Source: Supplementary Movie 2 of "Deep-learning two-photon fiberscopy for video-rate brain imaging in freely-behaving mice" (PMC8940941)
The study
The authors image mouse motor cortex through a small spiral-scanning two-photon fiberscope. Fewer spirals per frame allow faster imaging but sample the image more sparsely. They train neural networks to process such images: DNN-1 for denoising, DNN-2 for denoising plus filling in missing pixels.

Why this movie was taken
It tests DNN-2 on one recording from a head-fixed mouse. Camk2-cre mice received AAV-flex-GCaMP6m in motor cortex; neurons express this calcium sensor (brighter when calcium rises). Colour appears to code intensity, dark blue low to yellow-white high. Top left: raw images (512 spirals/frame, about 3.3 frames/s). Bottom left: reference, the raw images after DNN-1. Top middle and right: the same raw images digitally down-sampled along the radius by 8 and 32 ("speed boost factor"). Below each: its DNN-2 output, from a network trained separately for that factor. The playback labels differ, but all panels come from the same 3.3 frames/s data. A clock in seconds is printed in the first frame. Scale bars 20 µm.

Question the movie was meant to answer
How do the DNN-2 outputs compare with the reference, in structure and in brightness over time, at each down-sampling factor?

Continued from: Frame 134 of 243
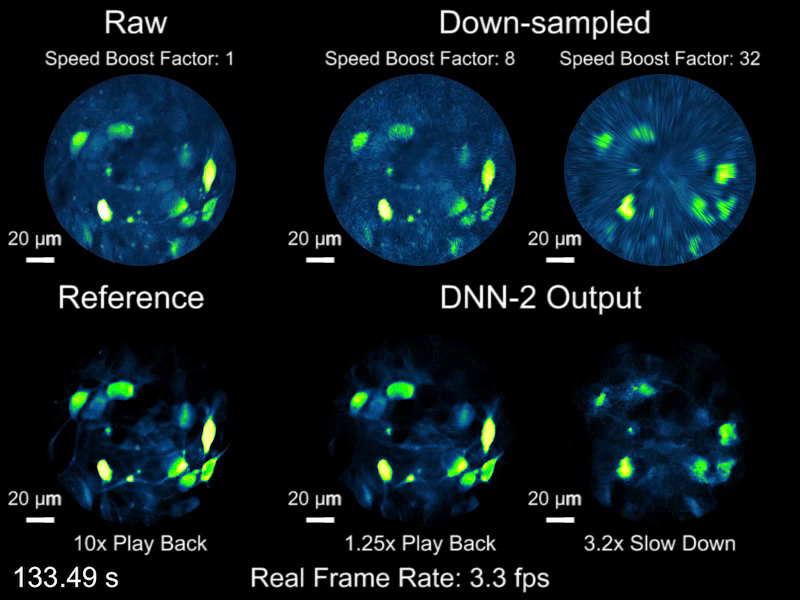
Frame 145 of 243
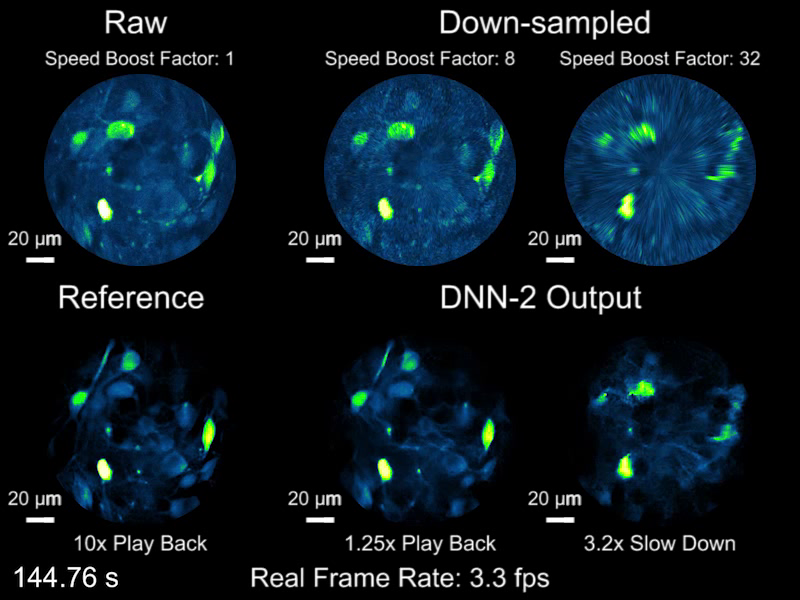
A top neuron fires with a thick, probably primary, dendrite, the patch quiets, and then a new upper and right-rim group switches on. In the raw images, this soma and process are bright at 135.6 s. The process has nearly vanished by 137.8 s while the soma fades over several seconds, again fitting faster clearance in a thinner compartment. The rim spindle dims over about 8 s, so it probably kept firing. At 140.8 s the straight process that lit at 64 and 78 s lights again while the top soma keeps fading. It has now fired alongside different cells and joins no bright soma, so it probably belongs to an out-of-plane neuron. By 144.8 s the arch neuron has refired, along with an elongated upper-rim cell and an angular structure at the spindle's site, probably an overlapping neighbour. Shared input is plausible.

The reference and factor 8 show the top neuron by 138.7 s and the straight process by 144.8 s, which factor 8 shortens; both lack the final group. Factor 32 is prompt, but reduces that process to specks and the rim cells to faint fragments, while the arch neuron stays bright but ragged.

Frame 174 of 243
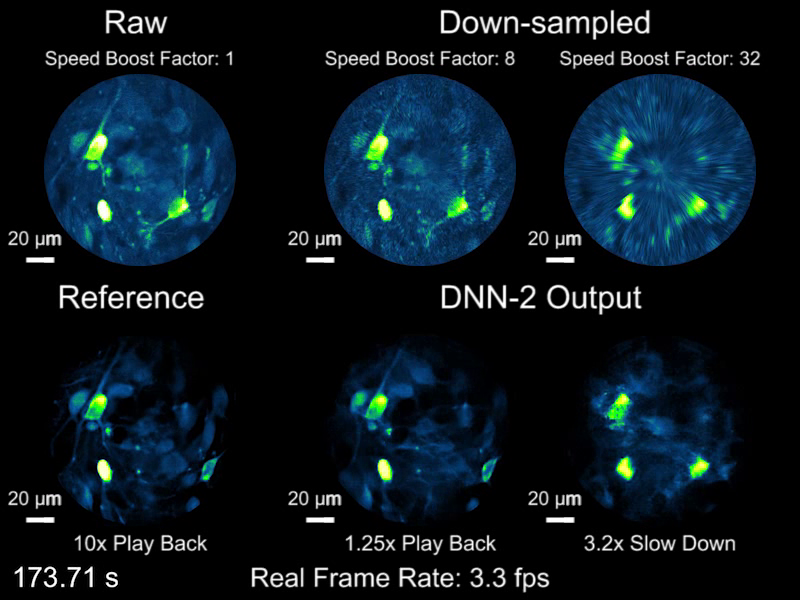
Activity moves through several small groups, separated by a quiet patch near 164 s. In the raw images, the arch neuron fades as the compact lower-right cell, a ring-like neuron beside it and the lower branches light by 154.8 s; the ring's dark centre is probably its nucleus. By 158.8 s the upper-left and a lower-edge neuron are bright, then both fade. The upper-left cell's neighbour fires by 168 s and the angular rim neuron a second later; both fade until, at 173.7 s, the neighbour brightens again past its first peak, a second burst. Its thick process joins the soma, supporting its identity as a primary dendrite. One of the touching neurons now fires with its vertical and oblique processes.

The reference and factor 8 agree on the ring, branches and somata, though factor 8 weakens fine upper-left dendrites. Their lag is now about 5 s, roughly 3% of elapsed time throughout, so a panel playback-rate mismatch is likely. Factor 32 is prompt, but breaks the ring into specks, loses dendrites and nearly erases the fading rim cell.

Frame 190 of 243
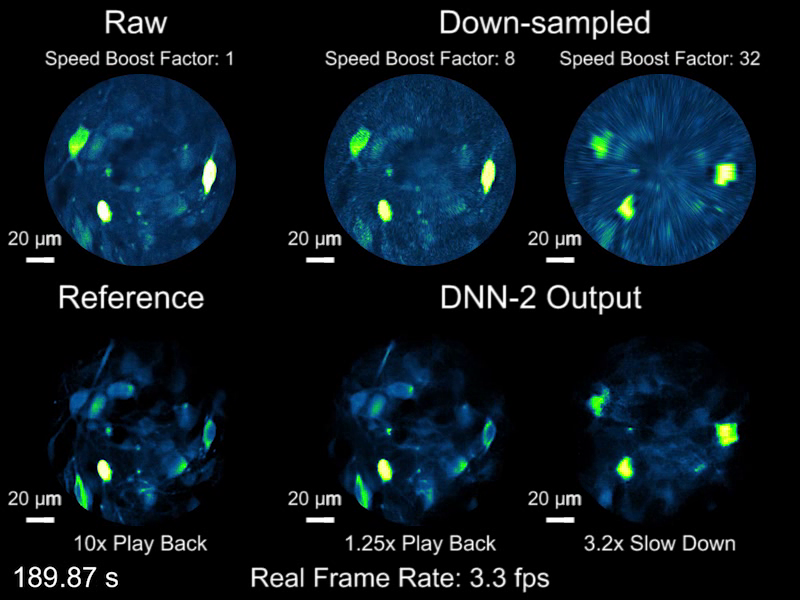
Neurons in this patch fire in turn again, ending with a strong burst in the rim spindle. In the raw images, the upper-left cell's neighbour and one touching lower-right neuron clear their dendrites by 176.8 s, ahead of their somata. The arch-shaped upper neuron and the straight upper process light by 178.9 s. That process stays bright to 181.9 s as nearby somata dim, supporting an out-of-plane owner. The rim spindle brightens at 181.9 s and fades; a lower-left spindle peaks near 183 s. The upper-left neuron then rises by 185.5 s and the rim spindle surges a second later, perhaps through shared input, though the coincidence is loose. The rim cell's dark, probably nuclear, centre disappears at its peak, so display saturation can hide a nucleus, weakening the overexpression reading of the persistently bright cell.

The reference and factor 8 replay these events 5–6 s late and agree on somata, including the nuclear shadow. Factor 32 is prompt, but fuses the arch neuron with its neighbour, reduces the process to a speck and trims the lower-left spindle to a short patch, though that cell's rise and fall survive.

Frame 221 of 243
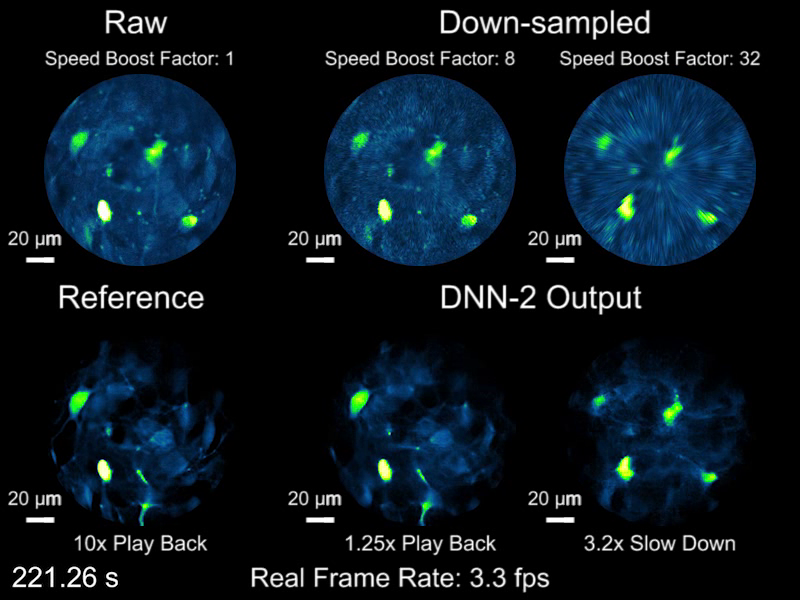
The upper-left neuron stays active through a sequence of shorter events, so it probably fires repeatedly. In the raw images, the rim spindle clears gradually over about 15 s. Near 197 s a touching lower-right neuron refires as the arch neuron brightens weakly; by 199.9 s a lower-edge neuron and an oblique process beside the upper-left cell are also bright. The upper-left cell surges with its dendrites by 205 s; they dim by 211 s while its soma persists. The lower branches light near 213 s with no bright soma attached, and are nearly clear by 217 s, when a neuron above the centre with a long descending dendrite and the compact lower-right cell switch on. The branches therefore probably belong to an out-of-plane cell, or undergo local calcium entry.

The reference and factor 8 show those branches 6–7 s late, peaking near 220 s, with close agreement in shape; factor 8 weakens fine upper-left dendrites. Factor 32 shows the final somata promptly, but earlier merges the upper-left soma with the process beside it, fragments the spindle, and shortens the branches to a stub that lasts only a second or two.

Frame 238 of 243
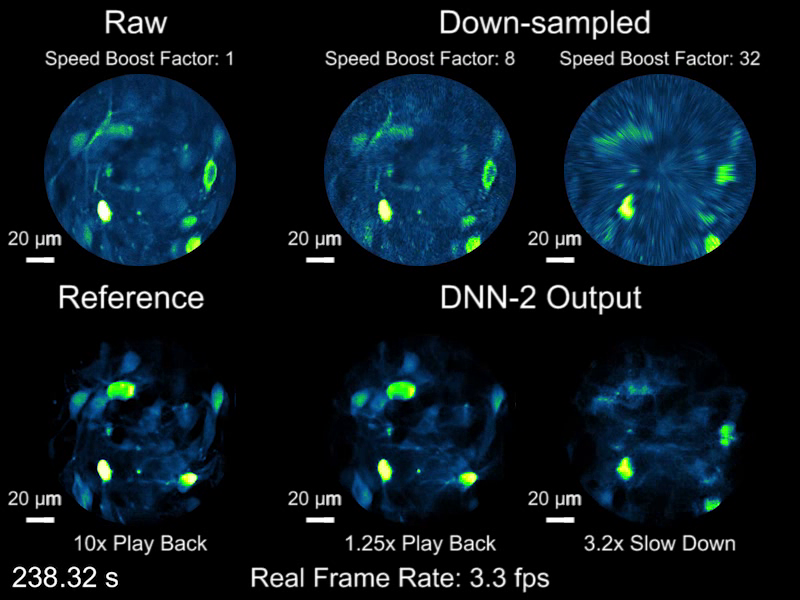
Activity passes from the central neuron to the right rim, then to an upper group and finally to a new rim pair. In the raw images, an upper-rim neuron fires by 224 s as the compact lower-right cell refires. By 227 s the arch neuron, the upper-left cell's neighbour, a top neuron and the lower-left spindle join, possibly through shared input. Processes beside the compact cell light about a second before its soma surges again by 229 s; that order cannot come from clearance, so they may belong to another cell or carry local dendritic calcium. A lower-edge neuron brightens near 235 s, and by 238 s the rim spindle, with its dark, probably nuclear, centre, and a lower-rim neuron are bright. A branching upper process lights too, its owner unclear.

The reference and factor 8 agree on the central neuron's descending dendrite, which dims ahead of its soma, consistent with faster calcium clearance in thin compartments, and on the processes beside the compact cell. Both show the rim and arch events about 7 s late, still fitting a playback-rate mismatch. Factor 32 is prompt, but splits the spindle, erases its nuclear shadow and reduces the branching process to specks.

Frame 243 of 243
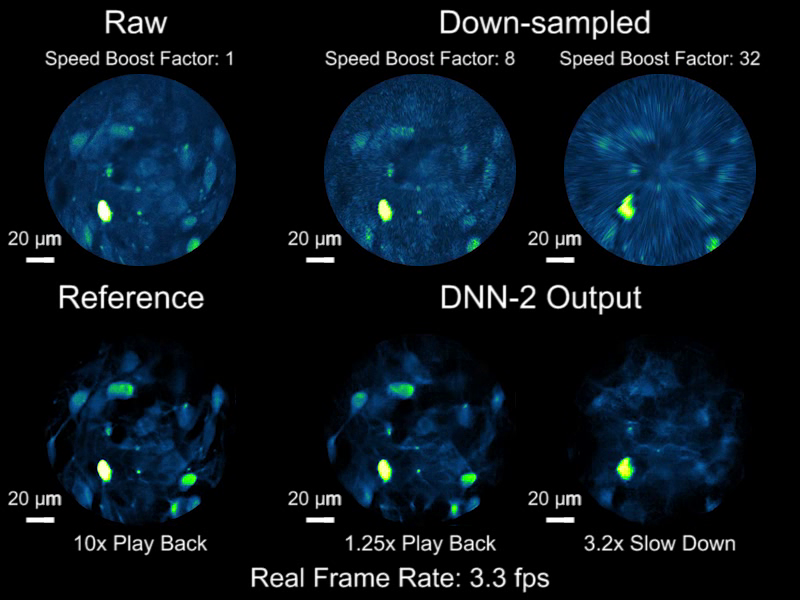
The last active neurons clear their calcium and the patch ends quiet, apart from the persistently bright cell. In the raw images, the rim spindle fades over about 4 s and the branching upper process is nearly gone, while the lower-rim neuron dims more slowly, perhaps because it keeps firing.

The reference and factor 8 agree as the arch and compact cells fade and two lower neurons switch on by 242.3 s; the one nearer the rim dims first. Both then show a left-rim cell body with a thin process, probably its dendrite, but factor 8 loses fine upper-left processes. Their lag means the raw spindle event is never replayed before the movie ends.

Factor 32 drops the spindle sharply by 239.2 s, as its sparse input does, so lost samples rather than the network shorten that event. It also cuts the lower-rim neuron by 241.4 s to under half its peak while the input still shows more of it, so there the network adds to the loss. Calcium therefore seems to clear too quickly: this output catches many onsets but distorts decay and anatomy, whereas factor 8 preserves both except for weak processes.

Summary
Excitatory motor-cortex neurons expressing GCaMP6m brighten when firing admits calcium and dim as they clear it. Activity here was sparse, with membership changing from episode to episode. One or two neurons at a time fired until about 33 s, when a lower-right group surged together (34–36 s). The upper-left neuron fired with its dendrites near 73 s, its neighbours followed by 80.5 s, and it refired by 86 s. Neurons across the patch were then recruited stepwise (90–96 s) and quieted near 101 s.

The upper-left neuron burst again at 111–113 s, three separated cells fired nearly together at 125.6–126.5 s, and the arch-shaped neuron and rim cells were active at 144.8 s. The rim spindle surged from about 187 s, and the last rim pair had faded or was fading by the end. Shared input may drive the groups, but near-coincident onsets were only slightly commoner than independent firing predicts (70 neuron pairs within 1 s, against about 55 ± 7), and behaviour was not shown. Dendrites usually dimmed before somata, probably because thin processes clear calcium faster. One cell stayed bright throughout.

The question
The movie shows no traces, but displayed brightness can be followed cell by cell. Factor 8 matches the reference closely in soma shape, position, order, rise and decay (trace correlation 0.94–1.00 over 18 somata, no delay between the two), but weakens or shortens some fine dendrites (frames 74, 114, 145, 243).

The reference and factor 8 run about 3% slow against the raw images and both inputs, reaching 7 s by the end, a playback mismatch. Factor 32 has no such lag, so it needs time-shifted reference images. Compared that way, it keeps the location and onset of nearly all strong somatic events (correlation 0.85–0.98), but fades too soon: median half-decay is 4.2 s against 4.9 s in the reference, a shortening mostly present already in its sparse input (4.3 s). It makes somata ragged, fuses neighbours and loses most thin processes, several of which keep only a tenth to a half of their brightness change. Display scaling and saturation limit exact brightness fidelity.

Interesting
1. The lower branching process lights without new firing of the touching soma (118 s and near 213 s), and stays dark when that soma fires with its own dendrites at 54 and 126 s. A straight upper process likewise lights repeatedly alongside different somata. Both may belong to out-of-plane neurons, or admit calcium locally. I am fairly sure of the dissociation, unsure of its cause. Volumetric imaging with sparse labelling would trace the owners; simultaneous soma–dendrite imaging would test local events.

2. One compact cell stays bright and apparently filled for the whole movie. Overexpression, an unhealthy cell or sustained calcium are possible; GCaMP accumulating in nuclei is a known side effect (PMC5904127). But most of this cell is at the top of the display scale, which can hide both a nucleus and real fluctuations, as in the rim spindle. Its persistence is clear, its cause uncertain. Unsaturated intensity data, a calcium-insensitive co-label and targeted recording would help.

3. Neurons recombine: the rim pair fires together at 42 s, but the spindle fires without its partner at 91 s and the partner alone at 168 s, and the upper-left cell fires both before and after its neighbour. This argues against a fixed relay; flexible shared input or largely independent firing both remain possible. Correlations across long recordings with tracked movement, plus single-cell photostimulation, would test this.

